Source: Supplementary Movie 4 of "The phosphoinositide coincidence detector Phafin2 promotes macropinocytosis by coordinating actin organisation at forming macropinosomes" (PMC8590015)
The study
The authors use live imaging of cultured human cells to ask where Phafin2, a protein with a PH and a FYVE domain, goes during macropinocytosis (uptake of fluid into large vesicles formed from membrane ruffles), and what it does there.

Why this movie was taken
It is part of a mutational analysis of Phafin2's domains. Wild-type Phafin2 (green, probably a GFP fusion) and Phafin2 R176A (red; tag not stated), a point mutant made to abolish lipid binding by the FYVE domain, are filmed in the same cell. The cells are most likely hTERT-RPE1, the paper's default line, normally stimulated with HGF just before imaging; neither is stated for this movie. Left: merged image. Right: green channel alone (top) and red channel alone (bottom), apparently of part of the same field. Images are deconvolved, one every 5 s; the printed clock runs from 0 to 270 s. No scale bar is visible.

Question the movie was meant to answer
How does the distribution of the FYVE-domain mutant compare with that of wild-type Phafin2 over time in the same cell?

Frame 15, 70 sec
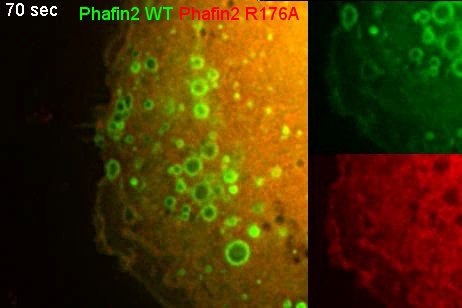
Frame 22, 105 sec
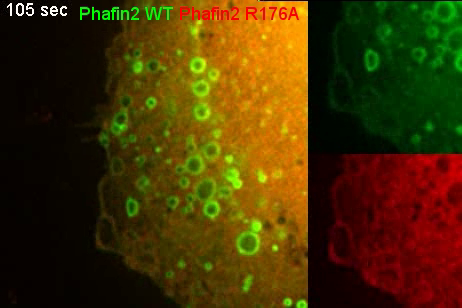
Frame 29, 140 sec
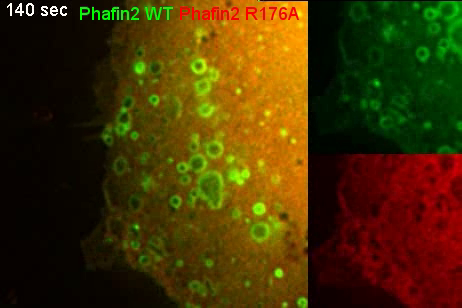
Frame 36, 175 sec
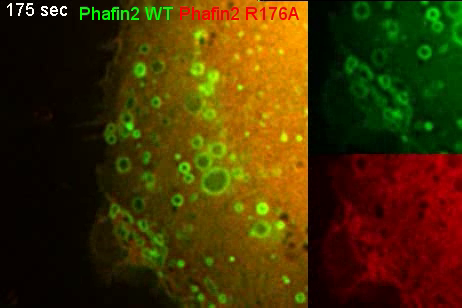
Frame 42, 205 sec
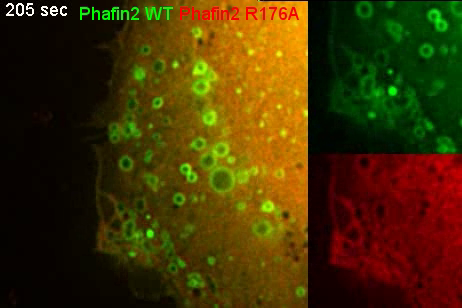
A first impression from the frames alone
Wild-type coats come in two pulses with an almost bare interval, on both vesicles. Frames: the older vesicle is brightly ringed at 60-75 s, faint by 90 s, and regains a rim from about 125 s. The younger is bright at about 80-115 s, faint by 125 s, and regains a rim from about 160 s. Both lumens stay visible in the mutant as dark holes, so the vesicles did not leave. Two visits are published for this protein. The sharp trough and similar gap in two vesicles of one cell are the part worth quantifying. Inference: one lipid combination may be cleared before VPS34-made PtdIns3P builds up, as if a timed erase step separates the stages.

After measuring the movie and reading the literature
Vesicle coat flashes, vanishes, then slowly returns
On the two newly swallowed fluid vesicles that could be followed, the protein Phafin2 appears as a brief bright coat, drops almost to background for about half a minute and then slowly returns, which is the two-step behaviour the source paper itself reports, averages over many vesicles and largely explains.

The causal test cannot be run on this movie: it has no lipid probe, perturbation or z-stack. What follows about cause comes from the paper.

When a cell swallows fluid, the new vesicle must turn from a piece of surface membrane into an endosome. Phafin2 marks this change twice. The first reader noticed that, between the visits, the wild-type coat is almost gone from two vesicles behind the ruffling edge.

That observation holds on 2 of 2 vesicles tracked. The older rim peaks at 70 s (67 grey levels above background), falls to 11-13 at 90-105 s, and reaches 91 by 270 s. The younger peaks at 100 s (95), falls to 13-15 at 135-150 s and returns to about 45. Ringless cytosol scores 7.6 +/- 3.7. Focus is an unlikely cause: the dark lumen in the mutant channel is as deep in each trough as before it, the gaps are staggered in one field, and in Movie 1 a membrane-marker ring persists while Phafin2 is absent. Some measurements are less tidy. Rim and lumen depth climb together late in the older vesicle (r = 0.83), three control rings drift between 46 and 98, and the younger return dips to 18 at 205 s. The second phase is a ramp, not a pulse.

Loss and return recur in 2 of 4 movies opened, one vesicle each. Movie 2 shows burst and loss, with return not followed. Under SAR405, one vesicle ends at floor but partly re-brightens on the way.

This is the result the movie illustrates. Its description calls wild-type Phafin2 biphasic, Figure 3f plots this experiment for 15 vesicles, Figure 2a's legend says that Phafin2 is 'completely lost' before a slower second recruitment, and Figure S1 shows the gap in two other cell lines. A companion paper repeats it.

The paper also supplies most of the cause. The first visit needs the PH domain and VPS34-independent PtdIns3P, with PtdIns4P; the second is lost with SAR405. The authors attribute release to dephosphorylation, and a breakdown cascade ending in MTMR6 was known. So a fading lipid combination followed by VPS34's product is supported. A separate timed erase step is not: the PtdIns4P probe is still falling when Phafin2 is lowest, and PtdIns3P is already rising in Figure 4f. Removing the phosphatase while imaging both lipids would decide it. The finding is real, but already published here, so I score it low.

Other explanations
1. Focus loss or vertical motion: about 4%. For: single plane; r = 0.83 between rim and hole depth in the older vesicle; drifting control rings. Against: hole as deep in the trough as before it, staggered gaps in one field, membrane ring persisting in Movie 1. 
2. Bleaching, scaling or compression: about 1%. Against: the signal recovers and other rings stay bright. 
3. A dedicated, timed phosphatase step (first reader's inference): about 10% as a distinct mechanism. For: the published SHIP2-INPP4B-MTMR6 cascade; MTM1 strips Phafin2. Against or missing: no phosphatase was removed or timed in the gap; lipid probes change gradually. 
4. Shedding of the first coat by a bud or with actin: about 10% as a contributor. For: a bright bud as the rim empties in Movie 3. Against: none seen by eye on either vesicle here. 
5. Competition by APPL1: about 5%. For: APPL1 rises in the gap (Fig. 2a, n=15). Against: correlation only.

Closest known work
PMC8590015 (source, opened): nearest; same burst, loss and slow return in the same assay. What is left is only two per-vesicle time courses from one cell, not a new result. 
PMC8325962 (passages opened): 'distinctive biphasic localization', citing a 2017 preprint by the same group; n=13 curves with JIP4; its focus is tubules and JIP4 at the later stage. 
PMC4179697 (review, passages opened): breakdown of PtdIns(3,4,5)P3 to PtdIns by SHIP2, INPP4B and MTMR6 in ruffles, and later class III PI3K PtdIns3P; same lipid logic, no Phafin2 and no gap timing. 
PMC9324892 and PMC5368057 (search openings only): lipid binding by Phafin2 domains, not this dynamics.

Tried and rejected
Focus loss: tested with lumen-hole depth and control rings, unlikely but not fully excluded without z-stacks. Frame faults: none. A fixed gap length: about 25 and 30 s at a threshold of 20, not estimable from two vesicles. More vesicles in the main movie: upper-margin crops viewed, too crowded for clean tracks. First Movie 3 script failed on array sizes and was rerun. SAR405 control vesicle: measured, ends at floor but partly re-brightens first, so not a clean single-vesicle control. Search for PtdIns4P/Sac1 clearance on macropinosomes: no paper on this gap. My first draft said the control rings stayed at 55-98; the correct lower value is 46.

